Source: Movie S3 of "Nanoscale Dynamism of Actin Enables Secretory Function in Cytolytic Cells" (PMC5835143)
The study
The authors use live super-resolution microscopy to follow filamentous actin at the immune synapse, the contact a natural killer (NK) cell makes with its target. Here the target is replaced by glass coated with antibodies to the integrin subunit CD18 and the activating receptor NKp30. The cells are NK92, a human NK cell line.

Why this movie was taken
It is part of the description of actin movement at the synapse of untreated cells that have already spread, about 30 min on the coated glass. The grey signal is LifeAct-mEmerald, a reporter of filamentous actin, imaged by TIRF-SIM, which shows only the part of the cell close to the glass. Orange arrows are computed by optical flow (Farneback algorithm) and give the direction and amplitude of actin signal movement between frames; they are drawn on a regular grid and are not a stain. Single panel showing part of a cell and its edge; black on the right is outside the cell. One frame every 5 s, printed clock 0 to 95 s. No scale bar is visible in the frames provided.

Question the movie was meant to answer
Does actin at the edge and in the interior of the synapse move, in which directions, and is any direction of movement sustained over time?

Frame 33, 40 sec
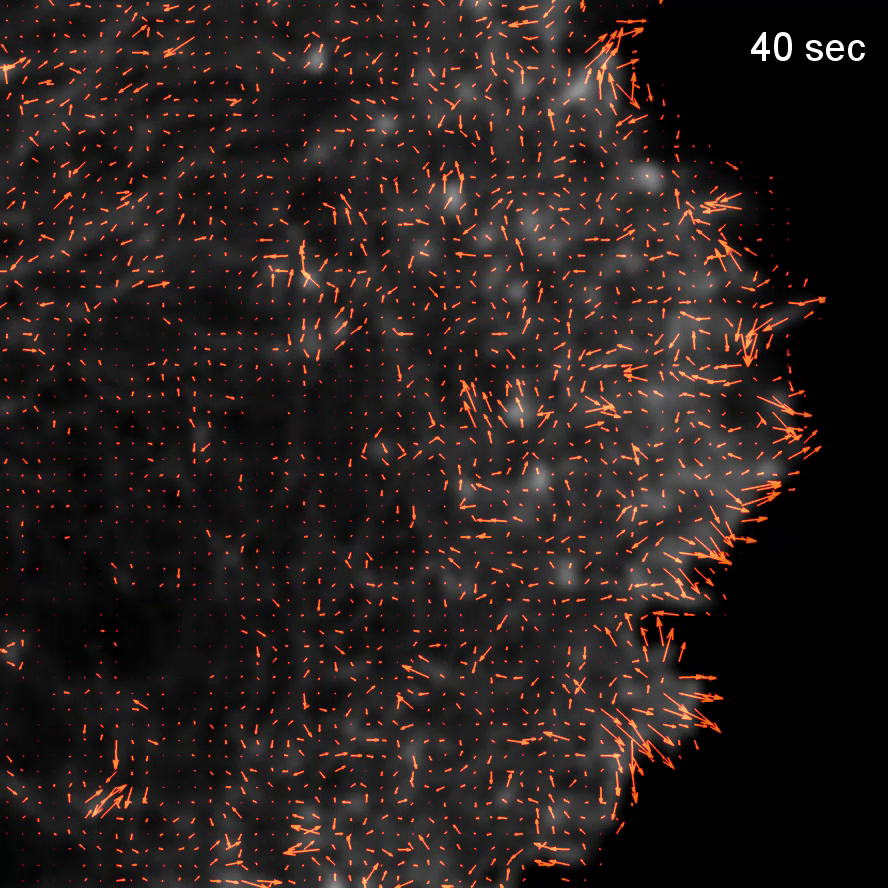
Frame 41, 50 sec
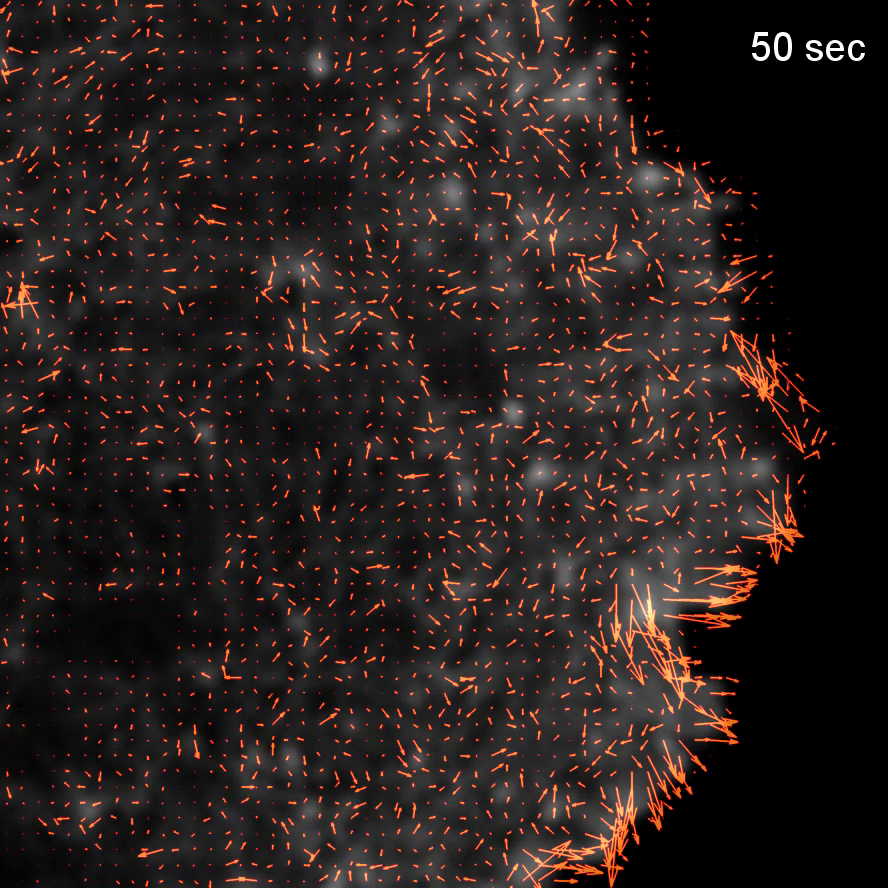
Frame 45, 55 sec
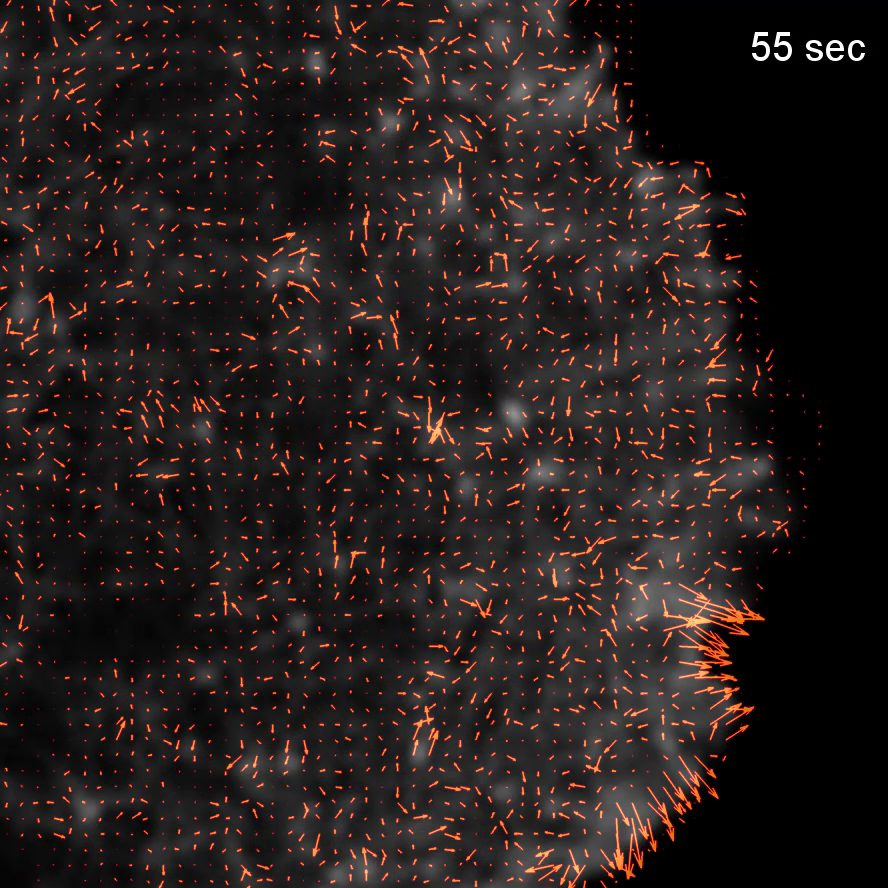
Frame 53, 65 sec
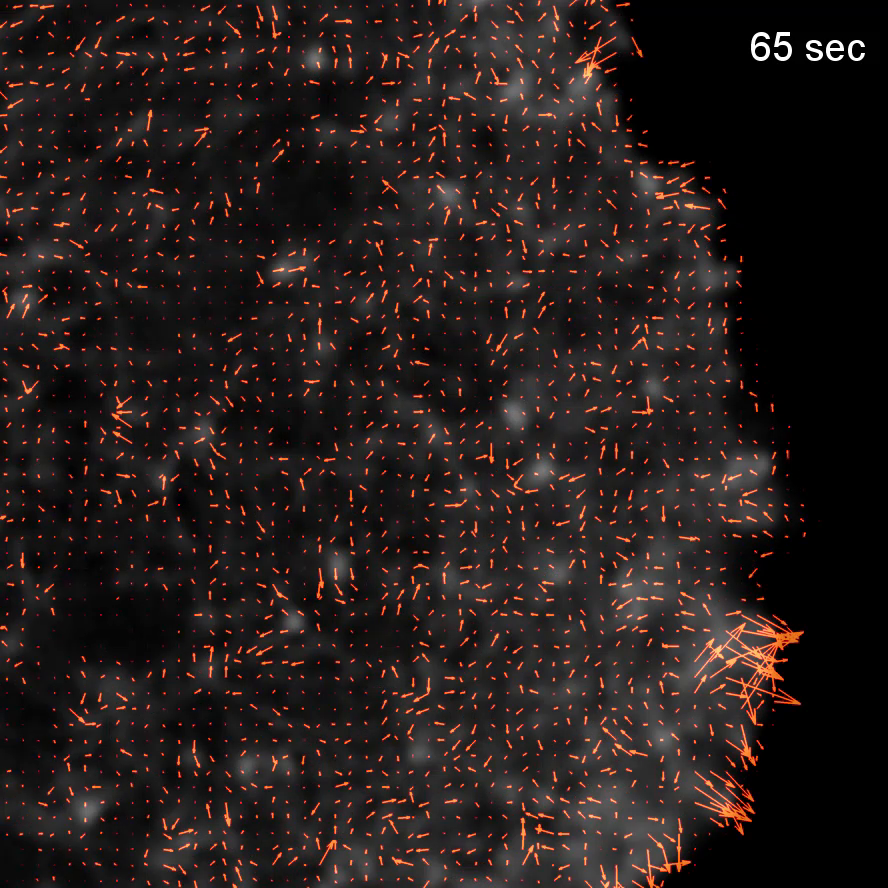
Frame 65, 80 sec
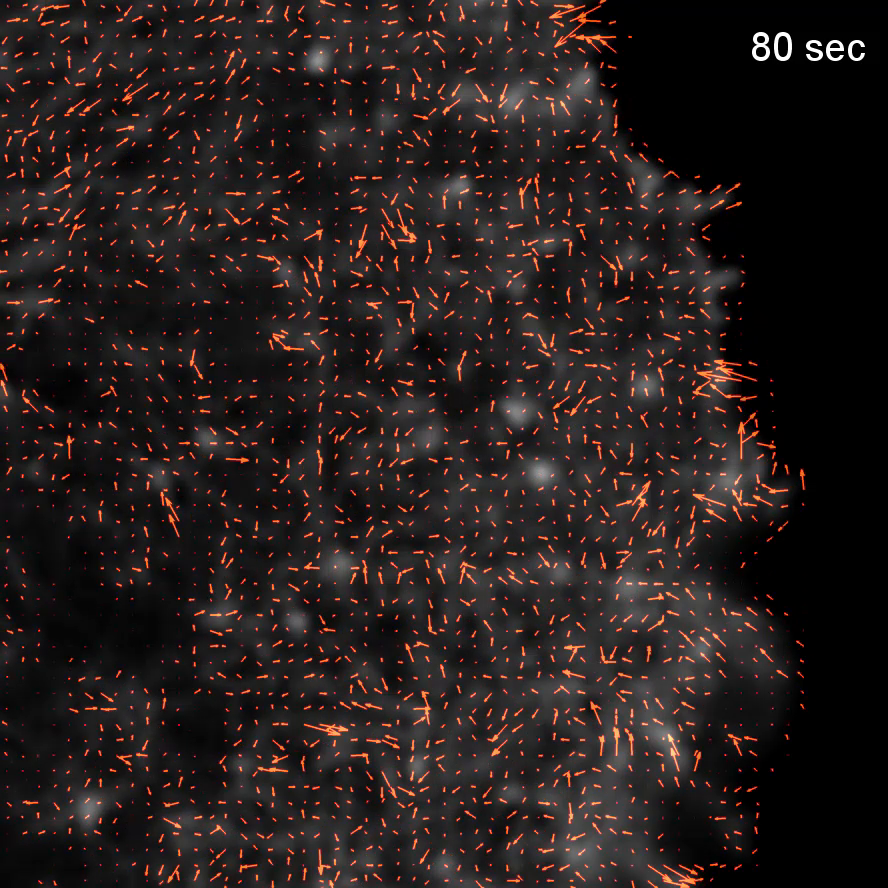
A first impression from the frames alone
Two protrusive fronts merge in the notch and push on together instead of cancelling. Seen: the flank and the separately started lobe close on the notch by 45 s. LifeAct brightens at its base by 50 s, and the recess fills by 60 s. The same stretch then becomes a convex corner at 65 s and still has outward vectors at 70 s, so protrusion outlasts the meeting by about 20 s. Established: in simple excitable actin systems, colliding waves usually extinguish each other because each runs into refractory territory. Inference: the notch may not have been refractory, or two pools of branched-actin nucleator added up. Merging membrane edges or relaxed edge tension could also release a surge.

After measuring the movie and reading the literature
Closing notch rides a broader edge advance
In one event in one natural killer cell, two advancing parts of the edge closed the gap between them with a bright burst of actin, but the upper part then stopped and the filled gap kept advancing for no longer than neighbouring edge that met nothing, so there is no sign that the meeting itself prolonged the push.

This rests on one collision in one cell. The tests that would settle its cause (many collisions, a membrane marker, a nucleator reporter, faster sampling) cannot be run on these data.

What is seen. A protrusion appears progressively lower along the right edge while a separate lobe grows ahead of it, leaving a notch. The notch held actin at 0-5 s, emptied by 15 s, stayed dark until 45 s and then filled; its root rose from 54 to 95 in one 5 s step while the control above it fell. The arrow-free movie of the same cell shows the same at the same clock times, so the drawn arrows did not create it.

What is not. The two fronts do not push on together. In the arrow-free copy the upper flank peaks at 50 s and loses a median 0.34 um by 75 s. The filled seam gains 1.23 um (range 0.34-1.31), the lobe 0.87 and the lower edge, which met nothing there, 0.97 (0.59-1.65). All three peak at 70 s and then withdraw. Thus the long push after meeting is shared by edge that did not meet. Across 24 automatically flagged fills in this cell, seam and neighbours advanced alike, 0.25 and 0.24 um.

Evidence against my reading. The seam has the largest median advance and speed; fills advance more than other non-notch sites, though their neighbours do too. The root brightening is reached by 10 of 29,850 rim boxes, although a stricter repeat found about five other sites just as strong. A short boost at contact remains possible, as does a chance focus, which this cell makes often (Fig. 4), or membrane settling into the TIRF layer.

Inference. I think the recess filled by sideways spread and then joined the lobe's own protrusion episode (about 65%). Annihilation of excitable waves does not require immediate arrest where they meet; it requires that neither passes on. No clear wave returned up the flank. So this is not a counterexample, though excitability is unproved.

Nearest known is ruffle collision in fibroblasts, where meeting parts annihilate and the rest merges (PMC4289068); travelling bulges and edge smoothing are also known (PMC3914813; PMC9033267). New is only the NK setting.

The paper describes short outward polymerization with protrusion. Fig. S3E prints 40 s and 60 s, before and after closure, without comment on the meeting; Figs 1, 3 and 4 do not analyse it. Low interest unless repeated.

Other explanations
1. Local summation of nucleators or tension release at contact (about 20%). For: root brightening reached by 10/29,850 rim boxes, highest seam median advance and speed. Against: same stop time as unmerged edge; range overlaps (unmerged lower edge up to 1.65 um); flank not rescued; no site-over-neighbour excess in 24 flagged fills; other rim sites brighten as much. Needs nucleator reporter and many collisions: not available.

2. Membrane already above the notch settling into the TIRF layer, or overlapping folds brightening the root (about 12%). For: outer pocket goes 2 to 87 in one step; dim diffuse edge seen at 75-85 s. Against: pocket near zero at 20-45 s, thresholds 8-24 nearly coincide before 50 s, and notch walls creep inward first. Cannot be excluded without a membrane marker.

3. A new actin focus at the root by chance (contributor to brightening, not to edge advance). The paper documents foci that appear, fuse and vanish in this same cell, mean lifetime 42 s (Fig. 4); a bright spot persists at the root. Not separated.

4. Arrow, duplicate-frame or display artefact (under 3%): event is in arrow-free mmc7 at the same clock times. Interior grey drifts, hence normalisation and neighbour control.

5. Geometric infill by branched actin: included in the best explanation; its share is unmeasured.

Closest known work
Nearest: PMC4289068 (opened), circular dorsal ruffles in fibroblasts: on meeting, the approaching parts annihilate and the remaining parts merge into one larger ruffle; lateral collisions: 79% mutual annihilation, 21% one survivor. Same: partial arrest with a joint remainder. Differs: dorsal ruffles, larger and slower; annihilation before contact.

PMC3914813 (opened): lateral waves around spreading cells and bulges splitting and travelling along the edge; excitable filament model. No collision found in the passages read.

PMC6413885 (opened): Dictyostelium waves annihilate on collision; local activity duration sets outward extent. Differs: giant amoebae, biosensors.

PMC9033267 (opened): HL-60 leading edge smoothed by lateral spreading of branched filaments. Differs: small fluctuations, migrating cells.

Left as new: only the setting, one notch closure at a mature NK synapse edge. No NK case surfaced in the title/abstract searches, which is not proof of absence.

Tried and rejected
Radial kymograph: unreliable in recesses; replaced by contour kymograph and rows, then arrow-free rows. Mask opening removes fingers; debris/neighbour sectors were excluded from the notch survey only.

Notch fills against all non-notch advancing sites: fills advance more (0.25 um vs median -0.13, IQR -0.47 to 0.17, 723 correlated site-times). This goes against my reading, but fills select already advancing sectors and neighbours advance equally; not decisive. First survey was truncated and lacked an advance criterion; rerun in a check.

Root-brightening null: the root box was chosen after seeing it, so the 10/29,850 tail fraction is not a p value. The first null was only loosely matched for edge distance; repeated in a check with boxes inside the cell. Boxes overlap heavily. Optical-flow arrows not used as speeds.

